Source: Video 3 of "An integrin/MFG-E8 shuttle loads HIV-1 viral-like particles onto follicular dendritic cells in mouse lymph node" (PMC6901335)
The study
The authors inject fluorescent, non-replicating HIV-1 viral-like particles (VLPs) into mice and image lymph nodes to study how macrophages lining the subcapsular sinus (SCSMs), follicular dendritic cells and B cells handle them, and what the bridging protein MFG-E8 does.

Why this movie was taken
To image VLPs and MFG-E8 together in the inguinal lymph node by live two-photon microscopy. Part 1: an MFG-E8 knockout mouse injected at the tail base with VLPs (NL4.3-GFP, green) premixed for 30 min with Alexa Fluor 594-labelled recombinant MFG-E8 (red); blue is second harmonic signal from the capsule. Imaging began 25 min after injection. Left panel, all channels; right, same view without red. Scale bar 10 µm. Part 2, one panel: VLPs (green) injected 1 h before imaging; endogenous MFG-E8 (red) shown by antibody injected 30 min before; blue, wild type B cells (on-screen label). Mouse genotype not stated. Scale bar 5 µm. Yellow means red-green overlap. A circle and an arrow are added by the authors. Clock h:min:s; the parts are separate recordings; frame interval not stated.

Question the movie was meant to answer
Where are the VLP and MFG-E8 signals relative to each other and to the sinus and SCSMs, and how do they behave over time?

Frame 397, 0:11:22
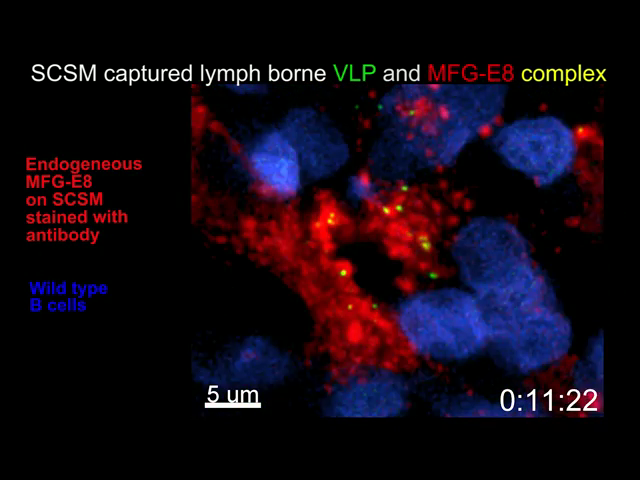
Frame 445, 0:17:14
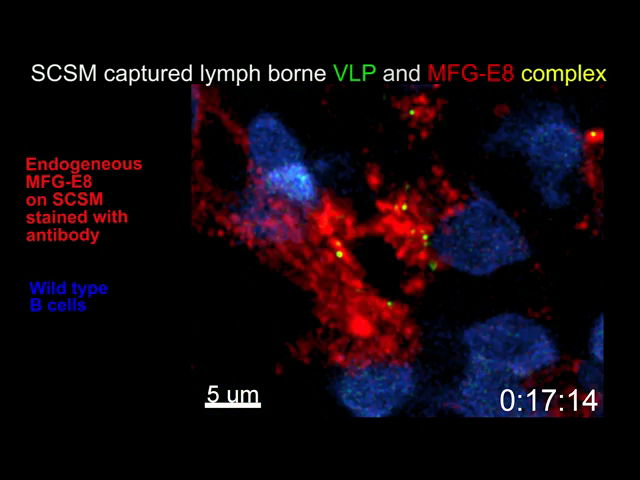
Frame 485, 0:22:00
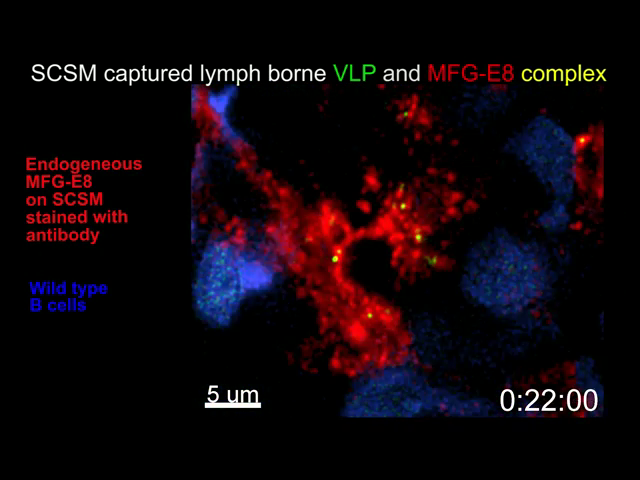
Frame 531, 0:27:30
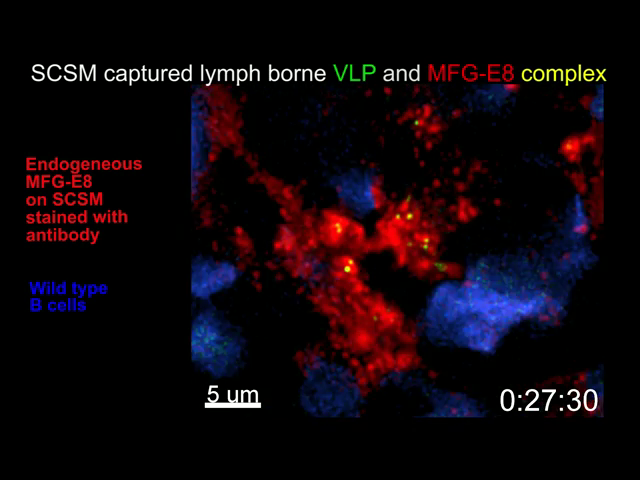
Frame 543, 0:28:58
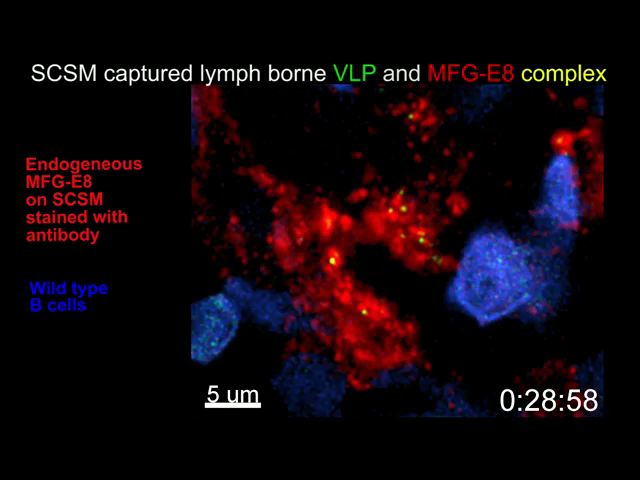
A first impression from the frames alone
MFG-E8 puncta accompany B cells without distinct VLPs, possibly macrophage fragments taken by B cells. Seen: small MFG-E8 puncta recur at the edge of the formerly docked B cell, clearest at 20:10-26:02 on its side away from the macrophage. They remain near it as it moves off, rounds up and changes shape. At 14:18 a thin B-cell extension on the arm also overlaps dense puncta. Established: in other lymph node studies, lymphocytes close to SCSMs can carry macrophage membrane fragments. Inference: B cells may leave with MFG-E8-bearing membrane, or MFG-E8 bound to their surface, while distinct VLPs stay behind. That would make transfer selective. Puncta on stationary unlabelled processes lying in line with the cells are a serious alternative.

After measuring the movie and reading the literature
B cell rests beside fixed MFG-E8 spots
The MFG-E8 spots that seem to travel with one B cell are a row nearly fixed in the tissue and already visible before the cell reached it, so this movie does not show B cells carrying away macrophage material.

What cannot be tested comes first: with no z-stack, no CD169 or CD21/35 label and no second recording, the structure carrying the spots cannot be named, and everything below rests on one docked B cell and one row of spots.

That B cell sits against an arm of an MFG-E8-rich sinus macrophage, and small MFG-E8 spots without bright VLP signal appear on its far side. The first reader asked whether the cell was leaving with macrophage membrane. The spots are real; their travelling with the cell is not.

From 14:18 to 17:14 the cell lies higher up and the patch below it is dark, yet the row of spots is already there. The cell then stretches down alongside it. After registration on the macrophage and subtraction of blue bleed-through, the main spot is found in 35 of 35 frames without a B cell and 26 of 26 under one, at similar brightness. Two of the other three spots measured in the row behave alike. When the cell's centroid shifted by nearly 4 um, the row still matched its tissue position (median r 0.41 over 77 overlapping frame pairs) and only at chance level the position it would have had if carried (0.15, chance 0.16). A synthetic row glued to the cell gave the reverse, so the test can detect carriage.

Some measurements point the other way. One of the four spots is brighter when the cell is there, and bright red pixels in the row rise by about a fifth. The row wobbles by up to 0.6 um. One further spot sits at the cell's macrophage-facing edge for about four minutes, but the cell barely moves then. Bleed-through, tugging or a very small uptake could each account for these.

The thin B-cell extension at 14:18 passes over clumps that are there before and after it. A second B cell, which overlapped many spots, had none in 7 of 8 frames after leaving.

The paper already shows what the row may be: VLP-free endogenous MFG-E8 dots near CD21/35-positive processes just below the macrophages (Fig 3A; with recombinant protein). It does not mention these spots in the movie. None of four other movies can test the point. Macrophage blebs on lymph node lymphocytes are published, enriched on innate-like cells rather than total B cells, and suggested to come from tissue preparation; this movie adds no good evidence for B cells. The first reader's own refutation, spots fixed in tissue while the B cell moves, is essentially met.

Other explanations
1. The B cell carries macrophage fragments or surface-bound MFG-E8 (first reader): about 3% for the row. For: one spot brighter and about 20% more bright red with the cell there; one undecided edge punctum. Against: the row precedes the cell and does not move with it; the left B cell leaves nearly clean.
2. Blue bleed-through or compression speckle: explains part of the haze and possibly the extra 20% (red/blue about 0.20 in B cells), not the row, which is clear in dark space and survives bleed subtraction. About 2% for the row.
3. Puncta on an unlabelled motile cell: about 2%; against it, the place is constant for 32 min.
4. Overlap at different depths: compatible with the best explanation; needs the original z-stack, not available.
5. Antibody trapped non-specifically on stroma: would change what the dots are, not that they are fixed. No in vivo isotype control for this movie was found in what I read.

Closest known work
PMC6901335 (source, passages opened; Fig 3A): same tissue and molecule, VLP-free MFG-E8 dots in the follicle in fixed sections; it does not describe this row live. PMC3365896 (passages opened): lymphocytes acquire CD169+ SCSM blebs, enriched on IL-7Ra-hi CCR6+ innate-like lymphocytes and NK cells compared with total T and B cells, and suggested to arise from fragmentation during tissue preparation. Same idea as the first reader's inference; differs in cell type, label and setting, and is not shown here. PMC5017864 and PMC11331050 (not opened, abstract openings only). Left as new: nothing of substance, only that such dots stay in place over 32 min in this one recording.

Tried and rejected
First detection count used one noise limit for dark and blue areas and no bleed subtraction; it made 2 spots, (251,559) and (293,536), look commoner under blue (32/39 vs 21/39; 25/56 vs 5/26). Redone with separate limits: the first evens out (35/39 vs 33/39), the second stays brighter under blue. Two stationary spots near the right edge, (208,597) and (233,588), show the reverse, dimmer under blue (11 vs 24; 12 vs 44), so covering cells can also hide spots. Position spread in a 9x9 window: uninformative, equal to a uniform search; replaced in a check. Correlation of time-averaged images at zero shift: blurred by residual drift (0.16-0.69); replaced by the frame-pair test. Cumulative phase correlation for drift replaced by direct registration. The docked-cell mask merges with neighbours in some frames (areas 29-56 um2), so the centroid shift is approximate; the images show the downward shift independently.

